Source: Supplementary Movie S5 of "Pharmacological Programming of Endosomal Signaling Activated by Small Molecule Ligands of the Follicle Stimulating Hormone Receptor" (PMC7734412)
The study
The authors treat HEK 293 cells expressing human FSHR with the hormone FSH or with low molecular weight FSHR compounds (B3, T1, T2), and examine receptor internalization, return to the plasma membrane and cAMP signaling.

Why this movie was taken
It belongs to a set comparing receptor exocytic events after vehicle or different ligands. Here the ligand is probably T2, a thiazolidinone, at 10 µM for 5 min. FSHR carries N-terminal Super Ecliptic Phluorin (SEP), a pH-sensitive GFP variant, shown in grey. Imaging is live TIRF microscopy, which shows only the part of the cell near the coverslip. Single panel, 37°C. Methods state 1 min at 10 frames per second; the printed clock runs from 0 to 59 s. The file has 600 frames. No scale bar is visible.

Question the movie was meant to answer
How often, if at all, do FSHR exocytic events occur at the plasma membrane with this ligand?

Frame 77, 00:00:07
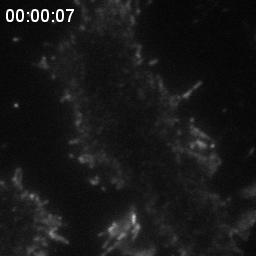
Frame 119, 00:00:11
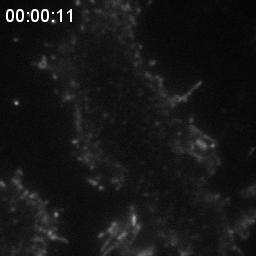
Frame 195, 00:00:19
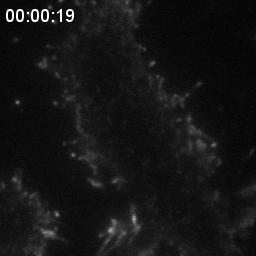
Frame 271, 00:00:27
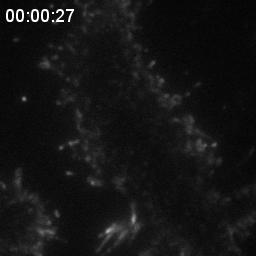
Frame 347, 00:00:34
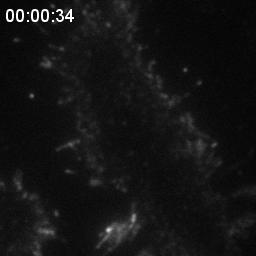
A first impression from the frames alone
An isolated receptor punctum moves toward the cell in steps, with pauses and no clear reversal. Seen: across the contact sheets the punctum is nearly still from about 7 to 19 s, advances from about 20 to 33 s, nearly stops until about 44 s, jumps ahead at about 45-50 s, then creeps. It covers roughly an eighth of the field width, toward the cell, while staying compact. Two other bare-glass spots, one far upper left and one beyond the upper-right margin from about 27-29 s, hardly move, so stage drift cannot explain it. The notes called the motion steady and left drift open. Known: cargo on filopodia and retraction fibres can be drawn rearward by actin flow, myosin or fibre retraction. Inference: the punctum may be a receptor-bearing tip or patch pulled in along a fibre too thin or too high to show in TIRF. An extracellular vesicle tethered to the cell would look similar.

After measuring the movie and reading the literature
Receptor speck jerks inward along unseen path
In one movie, a single bright speck of hormone receptor on bare glass moved about 4 micrometres toward a cell in slow runs, long pauses and one sudden half-micrometre jerk, perhaps because a thin cell fibre was pulling it in, although no such fibre could be seen.

The test that would establish the mechanism came out negative: no fibre is detectable between the speck and the cell. Actin and myosin involvement cannot be tested in these movies. What follows is a confirmed motion with an unproven cause, in one speck of one movie.

The first reader's description holds. A receptor-bright speck on bare glass is faint from about frame 40, brightens about tenfold at 6-8 s at constant width, and can be tracked to the end. It travels about 4 µm toward the cell: nearly still until 20 s, about 0.13 µm/s until 31 s, then a creeping pause, a half-micrometre snap at 45.5 s, and about 0.1 µm/s afterwards. Only 2 of 53 one-second steps go backward. Drift is about half a pixel and all frames are distinct. Two qualifications: the upper-right reference spot itself shifts about half a micrometre at 32-34 s, and the speed has finer structure than simple runs and pauses.

Pulls, pauses and a snap suggest something held to glass and drawn by an elastic link. A receptor patch on one visible filopodium of this cell advances inward at about 0.09 µm/s. Bead transport on HEK293T and MCF7 filopodia runs at 150±131 nm/s, and virus particles ride filopodia inward, though more slowly. My best guess, about even odds, is the end or bead of a thin protrusion being drawn in.

Against it, aligned averages show no more than 0.1 grey levels ahead of the speck at 8-16 px, while the same measurement gives 21.7 and 36.5 on two visible protrusions and 0.65 on a faint line. Nearer the speck, the cell side is dimmer than the far side in all four phases. A receptor-rich shaft on the glass is excluded; a steep or receptor-poor one is not. A tethered vesicle fits as well, and a loosely bound particle moved by flow is not fully excluded.

Of seven or eight off-cell tracks in this movie, two ended more than 5 px nearer a cell, and the other was swinging along an arc. In five other movies none was shown to do the same, though two unexamined video 4 tracks pass under one outline and the tracker misses dim spots. No drug effect can be claimed.

The passages read do not mention it, but Fig. 3A's T2 projection contains its path as a bent rod that looks like a filopodium. Directed inward movement beside cells is known; what remains is one FSHR-labelled example and a caution about maximum projections.

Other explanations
1. Vesicle or shed membrane particle held by an unseen tether or carried on an unseen fibre (about 25%). For: compact, arrives from below detection, no shaft. Against: no vesicle marker. Motion alone cannot separate it from a fibre end.
2. Receptor cluster sliding along a fixed, unseen fibre (about 8%). For: a patch spreads cellward on 1 visible filopodium. Against: the whole fibre must stay below detection.
3. Loosely bound free particle moved by flow, sticking and slipping (about 12%). For: no fibre is seen, the late path is nearly along +x, and the upper-right spot also shifts about 4.5 px. Against: that shift is mainly upward and slightly leftward, at 32-34 s, when the speck is nearly paused; other off-cell spots do not share the motion.
4. Other or unresolved, including an unlabelled neighbour's fibre (about 5%).
5. Drift or repeated frames: excluded (under 1%).
A T2 effect is untestable from one field.

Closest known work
Nearest opened: PMC2518865. HPV-16 particles move along filopodia and retraction fibres of HeLa cells at 2.2±0.8 µm/min, in line with actin retrograde flow (1-5 µm/min) and sensitive to actin/myosin drugs; the same is cited for the EGF receptor. Same: slow cellward travel of a small spot beside a cell; they also note that protrusions were often too far from the glass for TIRF. Differs: virus cargo, fibres visible by other microscopy, drugs tested; our runs, 6.4-7.7 µm/min, are above that range.
PMC8960877 (opened): bead transport at 150±131 nm/s on HEK293T and MCF7 filopodia; tips sweep. Our speeds fall within it. Differs: beads, actin label.
PMC6689027 (opened): HeLa filopodia grow, pause and shrink (28±3 nm/s, about four times slower than our runs); tips detach; membrane tethers without F-actin form.
PMC7815929 (opening only): axon retraction held by adhesion patches, with sudden bursts. PMC11473597 (opening only): migrasomes at retraction-fibre tips and junctions.
Left as new: one FSHR-labelled example with no visible fibre. One FSHR search found no match.

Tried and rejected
Rejected: stage drift and repeated frames, pure Brownian motion, uniform motion. A fibre in aligned averages was not found, with working positive controls. One control failed through clock text. One tracker run gave no output. The off-cell count depends on the cell outline: a cruder outline gave 2 of 5 in the main movie and 0 of 5 in the others, the better ones 2 of 7 or 8 and 0 of 16 or 2 of 29. A two-state run-pause model was not shown to be best: BIC kept falling with more segments.

